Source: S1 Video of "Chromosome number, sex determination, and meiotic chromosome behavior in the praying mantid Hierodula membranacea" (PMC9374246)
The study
The authors examine the chromosomes of the giant Asian mantis, using stained testis squashes and live imaging of male germ cells. They look at the chromosome set and at how autosomes and sex chromosomes behave on the meiotic spindle.

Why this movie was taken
It is the live record of one primary spermatocyte in meiosis I, from an adult male testis preparation at room temperature, with no treatment stated. Imaging is phase contrast, with no fluorescent marker; the colour tints report nothing. The paper says the spindle excludes phase-dense organelles such as mitochondria, so it appears as a cleared area. Single panel. Labels X1, X2 and Y in the first frame mark the sex chromosomes, linked as a trivalent; they are labelled again at 10:43 and 11:14. The cell periodically drifts out of focus. The printed date and clock (read as hours:minutes) run from 10:09 to 11:29. Many file frames are repeats. Scale bar 10 µm. Which of the two microscopes described was used is not stated.

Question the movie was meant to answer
Where does the sex trivalent lie on the spindle, and how and when do its chromosomes move compared with the autosomes?

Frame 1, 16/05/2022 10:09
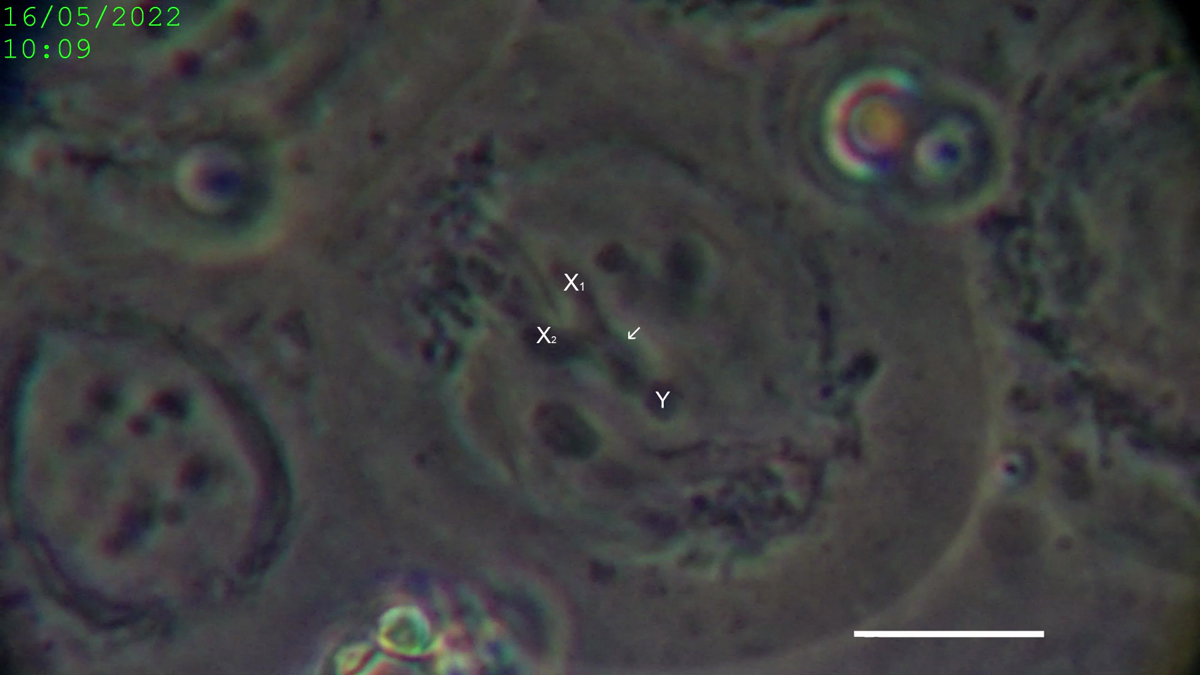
This primary spermatocyte is in meiosis I, the division in which paired homologous chromosomes part. Each autosomal bivalent normally attaches to both spindle poles through kinetochore microtubules, and the linkage between homologues holds it under tension until anaphase. The sex chromosomes pose a harder problem: X1, X2 and Y are joined as a trivalent, so two kinetochore attachments on the X side face one on the Y side. To give balanced sperm, X1 and X2 must go together to one pole and Y to the other. The movie asks whether this lopsided trivalent shares the autosomes' position and timing.

At this point the spindle is assembled and the chromosomes are still joined, so the cell is in late prometaphase or metaphase I. The spindle forms a cleared oval, with phase-dense organelles, probably mostly mitochondria, crowded outside it, densest near its two presumed pole ends. The trivalent already looks bipolar, with X1 and X2 extending toward one end and Y toward the other. The few autosomes in focus are compact bodies lying on either side of it, roughly across the spindle's middle. That fits a forming or formed equator, but one focal plane cannot show whether every bivalent is aligned, and microtubules are not resolved.

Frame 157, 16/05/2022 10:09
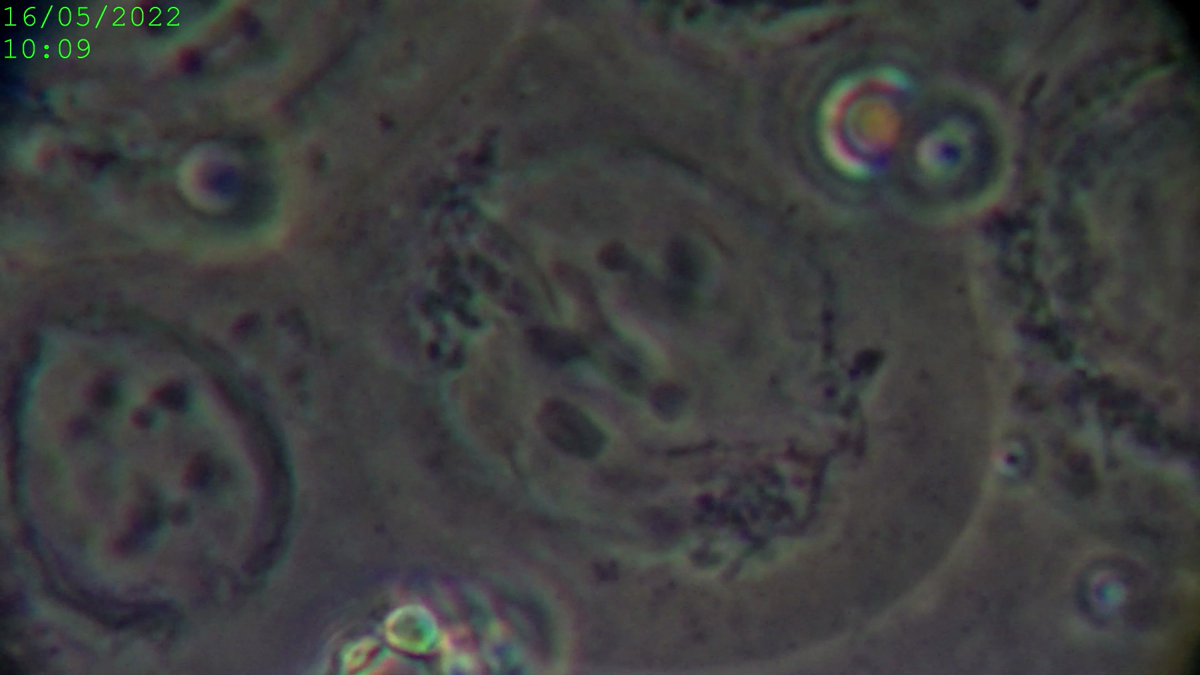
The spindle holds the chromosomes in place: within this same clock minute, neither the trivalent nor the autosomes in view shift relative to one another, and no homologues separate. The slightly sharper view reflects focus, not condensation.

With the labels gone, the trivalent's build is easier to read. X1 and X2 lie side by side on the half of the spindle facing one organelle cluster, and both converge on a slender stretch that ends at the rounded Y, toward the opposite cluster. The whole complex spans roughly 9 µm along the spindle axis, with about 7 µm between the dense X2 body and Y, and its middle lies near the level of the compact autosomes. That extended shape fits opposing poleward pulls on the X and Y kinetochores, resisted by the links between the chromosomes. Tension is inferred, though, since long chromosome arms could also lengthen the complex. An interval this short cannot tell a settled metaphase from slow prometaphase adjustment.

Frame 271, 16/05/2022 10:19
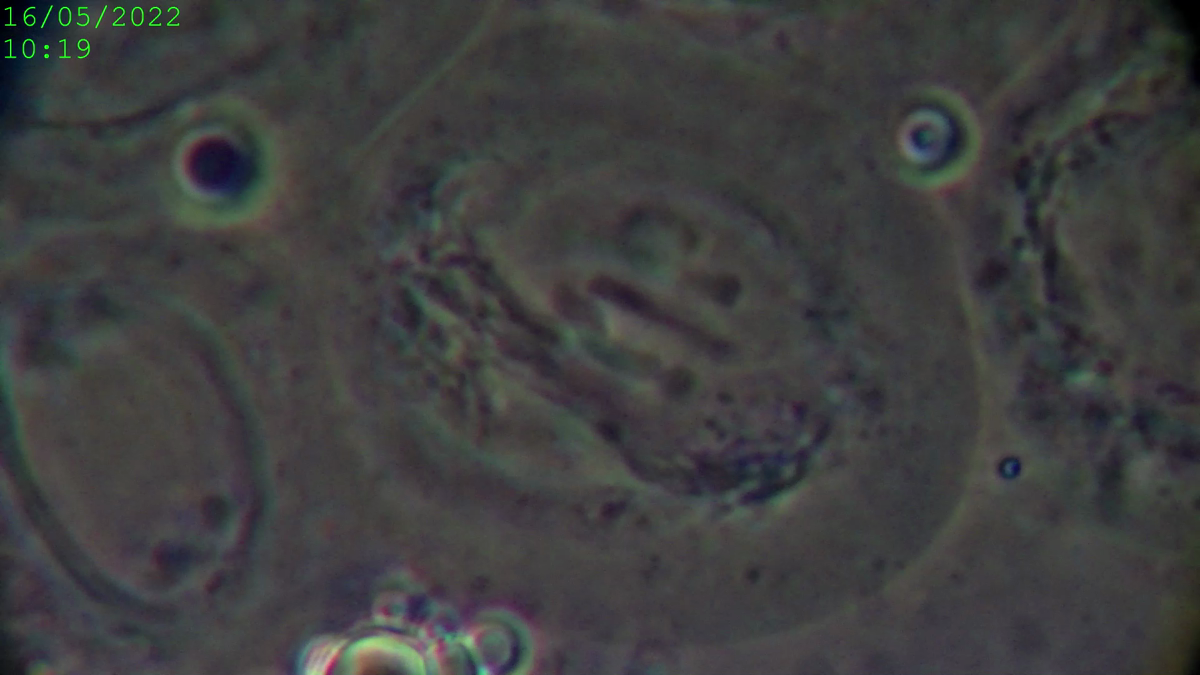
The spindle keeps its chromosomes joined and in balance for these ten minutes, with no anaphase separation. Until 10:17 the trivalent holds its place, X side toward one organelle cluster and Y toward the other, about 7 µm apart throughout. That persistence makes a stable bipolar attachment more likely than active congression, though slow adjustments could be missed. From about 10:13 a pale gap roughly 1 µm wide shows between the slender stretch and Y. Since Y does not move away, a thin link too faint to see is more likely than release.

By 10:19 the focal plane has shifted, so the changed chromosome pattern is not movement. It brings up a slender, continuous rod about 8 µm long, lying along the spindle axis. The trivalent can still be followed beside it as a softer X side, a pale stretch and a rounded Y, so the rod is most likely a separate autosomal bivalent stretched between the poles. The large autosome on the trivalent's other flank had already faded, most likely by leaving focus.

This plane also shows thread-like organelles, probably mitochondria, running along the spindle's flank between the polar clusters. They therefore seem to form a partial sheath around the spindle, which in other insect spermatocytes helps share mitochondria between daughter cells.

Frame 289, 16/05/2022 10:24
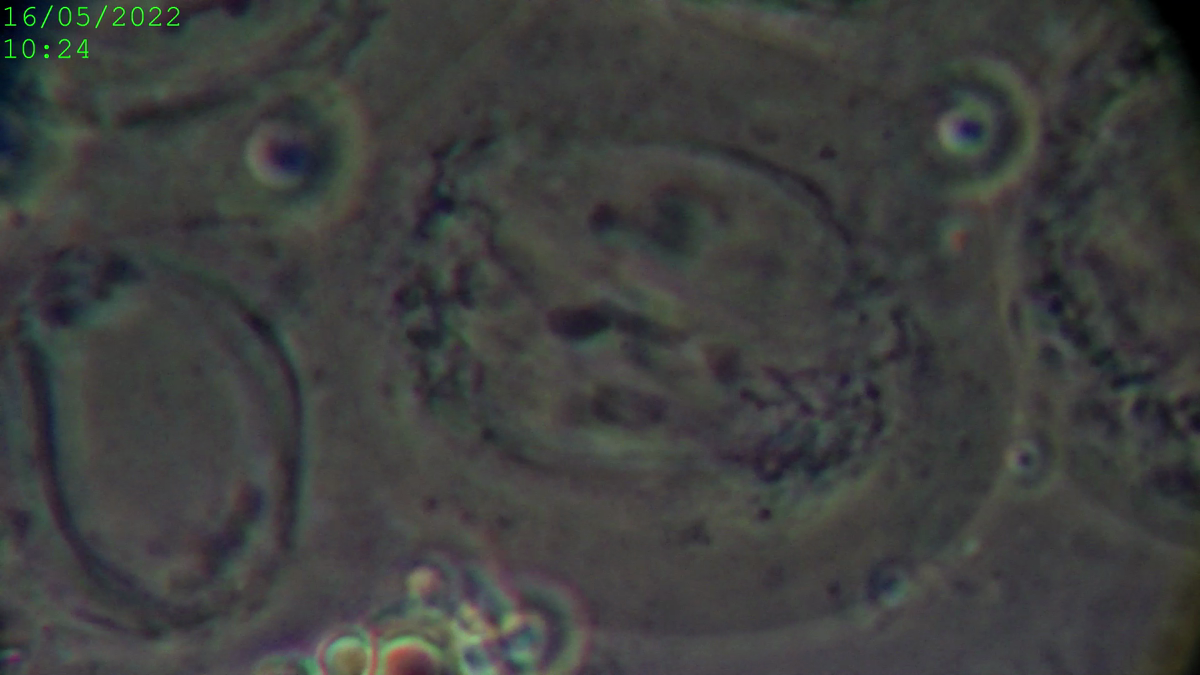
The spindle still holds its homologues together, and metaphase-like balance continues 15 minutes into the record. Focus returned by 10:20 to a plane containing the trivalent, so the abrupt change in chromosome pattern is optical. From then to 10:24 the complex keeps its orientation: the dense X side faces one organelle cluster, and a slender stretch runs toward the rounded Y near the other, ending short of it at the same kind of pale gap seen around 10:13–10:17. X1 and X2 now look like a single body, most likely because they overlap or one is out of focus. Y sits where the rounded body lay at 10:19, which strengthens that identification. The slender bivalent beside the trivalent fades simply because it lies at another level.

Autosomes lie on both flanks of the trivalent, with no poleward separation in view. This fits sustained opposing forces, with the linkages not yet released, although small oscillations could be hidden by refocusing. Thin, dark material borders the spindle between the polar clusters, supporting a surrounding organelle sheath, though membranes could contribute to that edge.

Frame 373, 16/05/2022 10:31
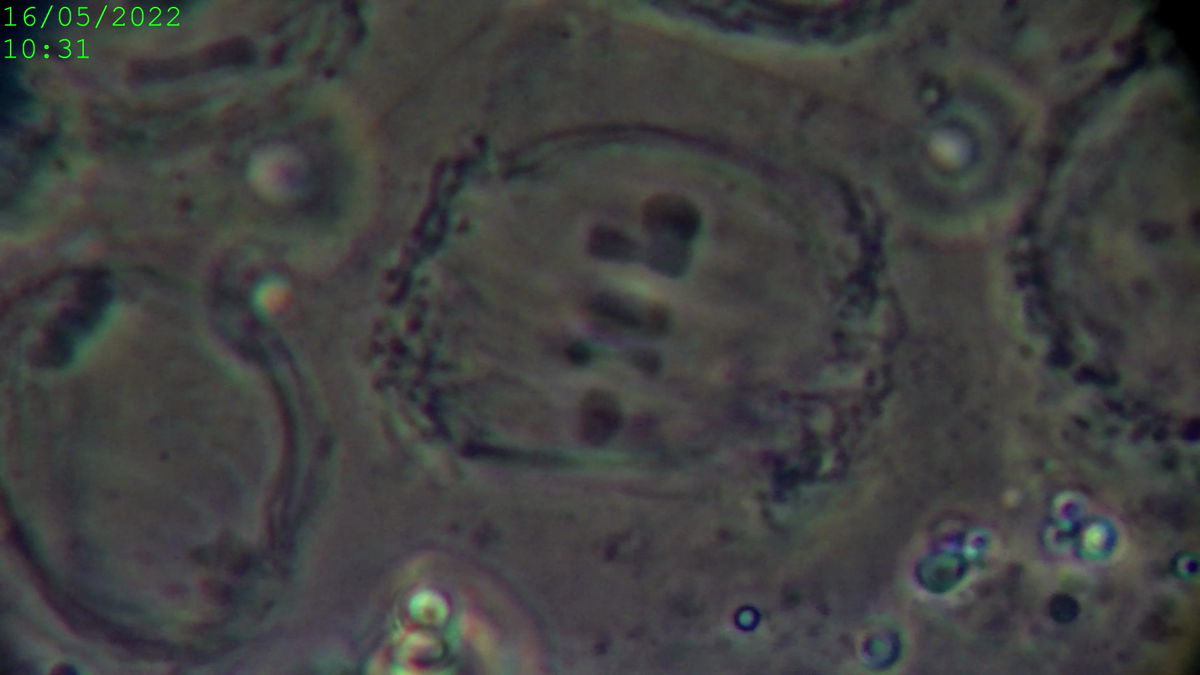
The spindle keeps its autosomes near the equator, 22 minutes into the record, with no sign of anaphase. Focus moves gradually to another level between 10:24 and 10:31, so the trivalent's slender X–Y stretch fades without evidence that it broke or moved.

This level shows the autosomes better: several compact bodies form a band across mid-spindle, and some look like two lobes set along the spindle axis. That is the shape expected of bivalents whose homologues are pulled toward opposite poles but still held by their links. One small pair has a clear gap, but it lies near the trivalent's earlier position, so it could be a stretched bivalent or parts of the sex complex. It is not evidence of separation.

The organelle clusters now appear as curved bands capping both ends, with thin dark borders along both flanks. This strengthens the case for a sheath around the spindle, and the caps show no clear pole-to-pole elongation.

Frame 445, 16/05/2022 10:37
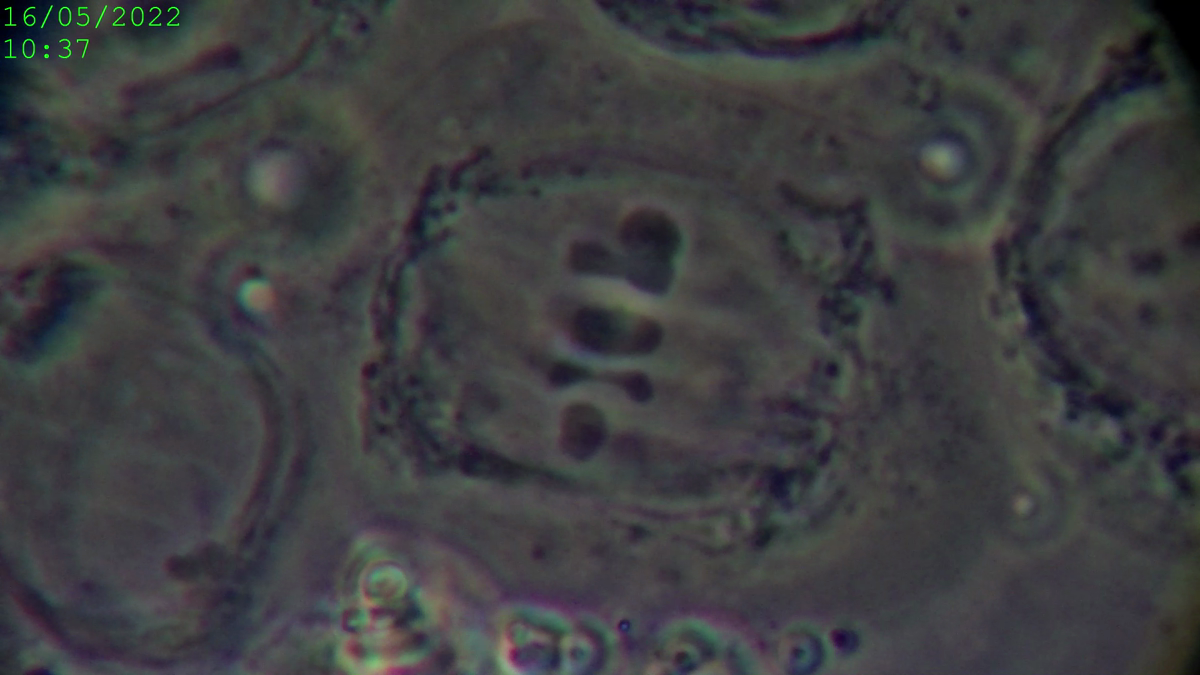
The spindle still holds its homologues together at 28 minutes, and the small pair in mid-spindle now shows how. A thin dark strand joins its two lobes, so the clear gap noted at 10:31 was a link out of focus, not a break. The strand sharpens gradually from about 10:33 while the lobes keep nearly the same spacing, so focus, not stretching, explains its appearance.

This dumbbell is most likely a small autosomal bivalent, its homologues drawn toward opposite poles but held by chromatin at a chiasma or another linkage. It could still be part of the sex complex. Its thicker neighbour has two lobes with a broad waist, so bivalents may differ in size and linkage position while sharing the equator. The lobed group on the far flank could be overlapping bivalents or the trivalent; I cannot assign it.

The organelle caps rearrange slightly but stay about equally far apart, so there is no sign of anaphase elongation.

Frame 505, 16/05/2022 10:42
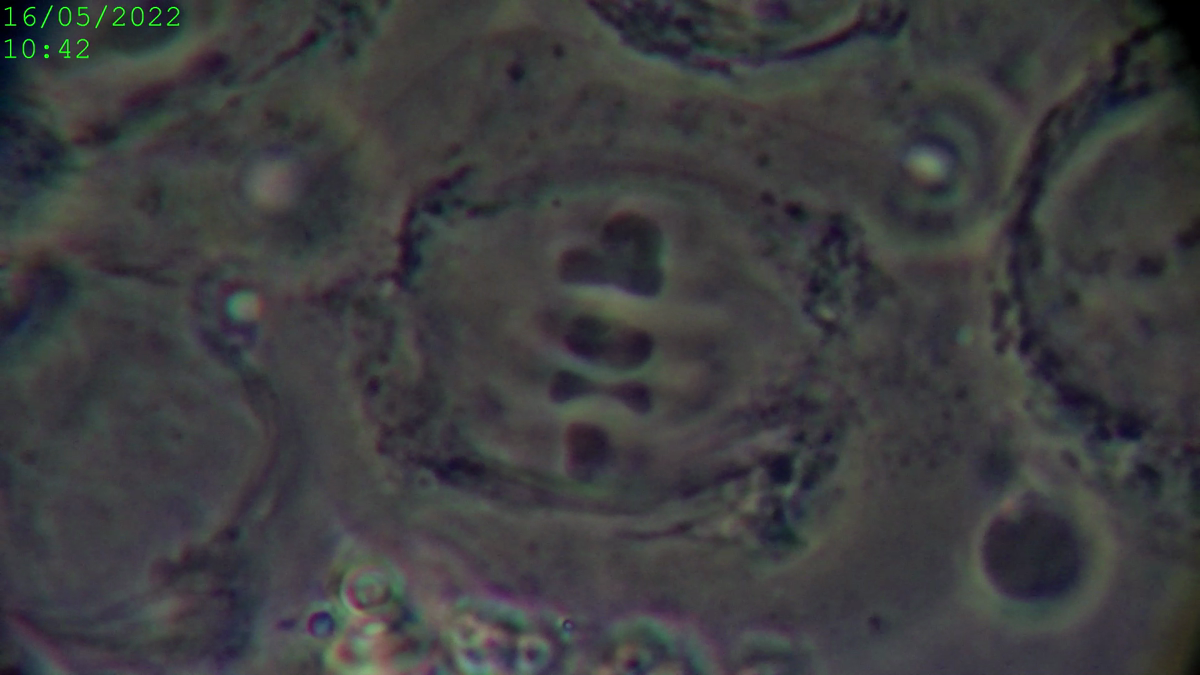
The spindle keeps its autosomes linked and balanced at the equator, now 33 minutes into the record, with no anaphase onset. The dumbbell bivalent's lobes stay about equally far apart and its strand remains continuous, now looking broader and flaring into each lobe. Several minutes of continuity support a real chromatin link drawn out between opposed kinetochores, rather than an overlap. The thicker neighbour also keeps its two lobes and waist. The bodies shift slightly as a group, more likely cell drift than chromosome movement.

The organelles are less static: the caps loosen and regroup, and the cleared area looks more oval, though focus contributes. The caps' separation barely changes, so this is not spindle elongation.

The trivalent cannot be identified here, so its timing stays untested. In other mantid spermatocytes, an unpaired X lacking tension delays anaphase; whether a similar checkpoint signal, or just normal metaphase duration, explains this wait is unknown.

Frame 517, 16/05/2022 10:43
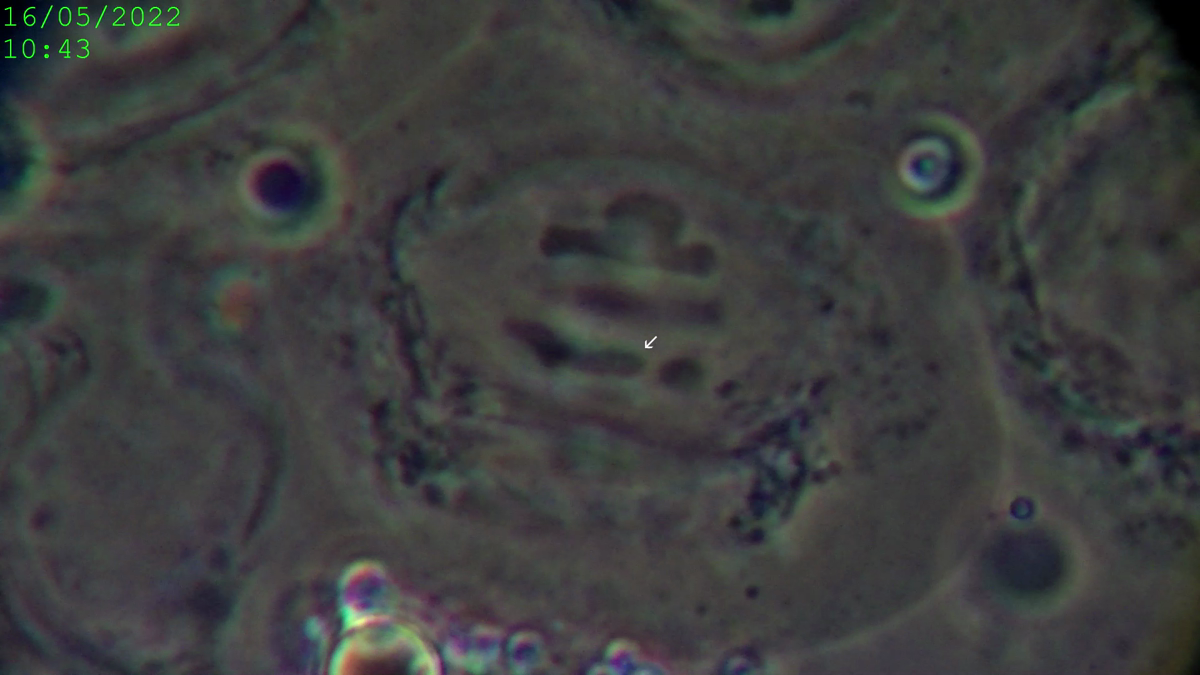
The sex trivalent probably comes back into view, still lying along the spindle axis beside the autosomes. The focal plane changes sharply within about a minute, so the new arrangement is not chromosome movement. A dense, tapering body, probably the X side, faces one organelle cluster and continues into a paler stretch, marked by the authors' arrow. A rounded body lies beyond it toward the other pole, where Y sat earlier.

The gap before Y is about as wide as the one seen at 10:13–10:17, roughly 1 µm, and the X side and Y are still about 7 µm apart. A thin, unresolved link therefore explains it better than a new detachment. X and Y have kept the same polar orientation for 34 minutes, which favours stable bipolar attachment.

The slender bivalent of 10:19 also reappears beside the trivalent, still about 8 µm long, so it has not stretched toward anaphase. It now lies about 20° from its earlier direction, and the trivalent has swung the same way by roughly 13° since 10:09, while structures outside the cell barely turn. The whole spindle is thus slowly rotating, or the cell is turning with it, without upsetting its chromosomes. The organelle caps are about equally far apart, and nothing shows anaphase onset.

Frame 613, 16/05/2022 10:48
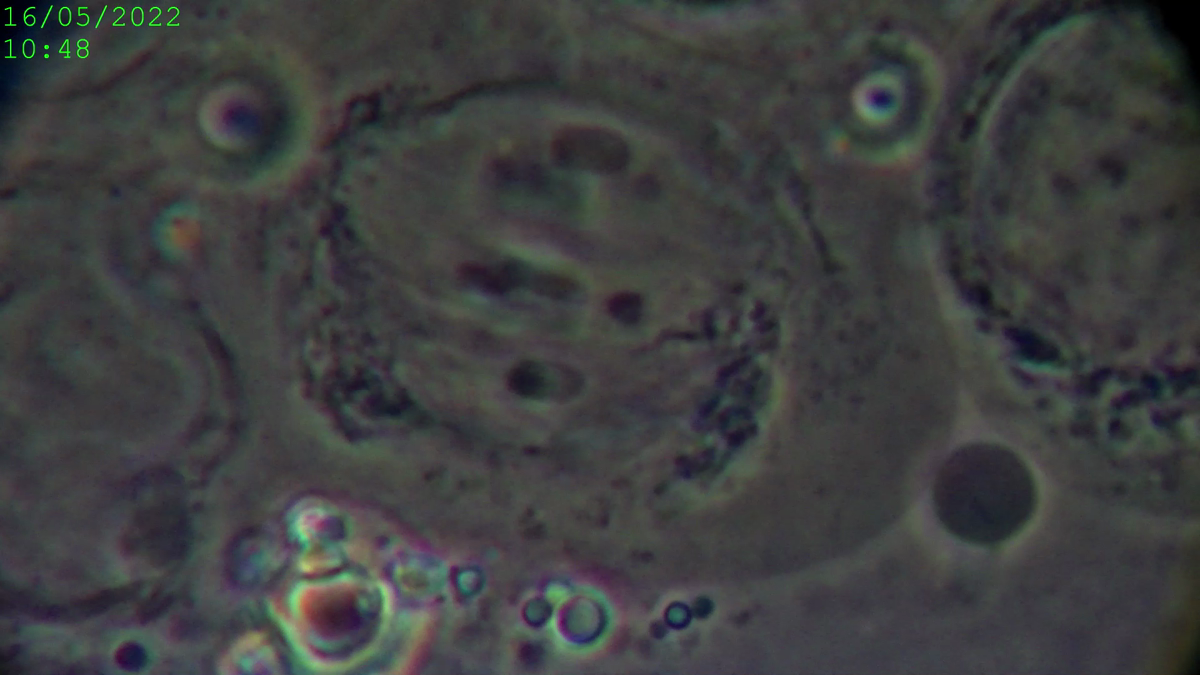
The spindle still holds its autosomes near the equator at 39 minutes, with no sign of anaphase. The whole field, neighbouring cells included, has shifted and the focus has changed, so displacement of the chromosomes across the view is not segregation. Autosomes on both flanks of the probable trivalent are compact, and one newly visible body has closely apposed dense and pale parts, as expected of a bivalent whose homologues are still linked. This weakens the suggestion that the longer pairs at 10:43 were nearing anaphase.

The probable trivalent straddles the equator, its dense X side and rounded Y still facing opposite organelle caps. The distance between them is little changed, so Y is not visibly moving poleward. The gap before Y persists at the new focus: a fine link may be unresolved, or the link may already have loosened without movement. The caps look more compact but no farther apart, which argues against spindle elongation.

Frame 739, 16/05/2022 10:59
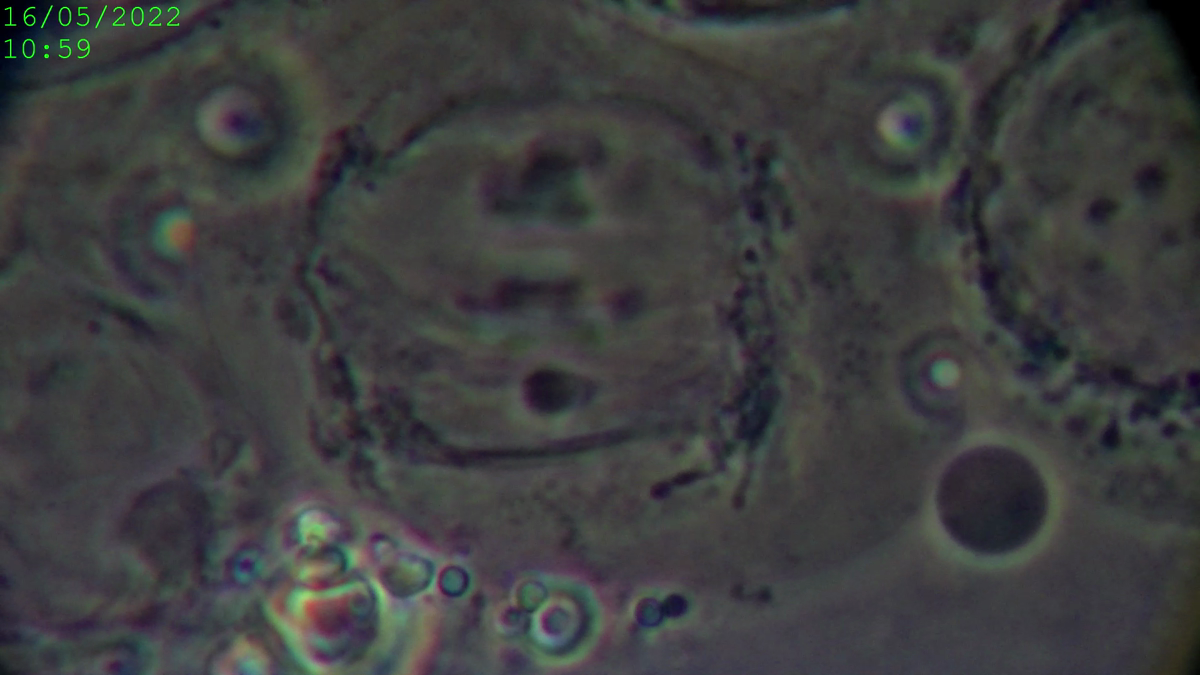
The spindle still holds its homologues together at 50 minutes; the visible reorganisation is among the organelles around it. Autosomes stay at the equator on both flanks of the probable trivalent, whose X side and rounded Y keep their positions and spacing. Y has not begun a visible poleward movement, although both blur by 10:59 as focus drifts. The autosome with dense and pale parts looks more compact, probably for the same reason.

From about 10:52, the organelle caps extend gradually from clumps into bands spanning both spindle ends, and the cleared area becomes barrel-shaped. A thread along one flank thickens and by 10:59 nearly joins the bands, further supporting the sheath. Because this builds over several minutes, real redistribution probably contributes, perhaps by microtubule-based transport or passive exclusion, but changing focus could exaggerate it. The caps are no farther apart, so the new outline is not anaphase elongation.

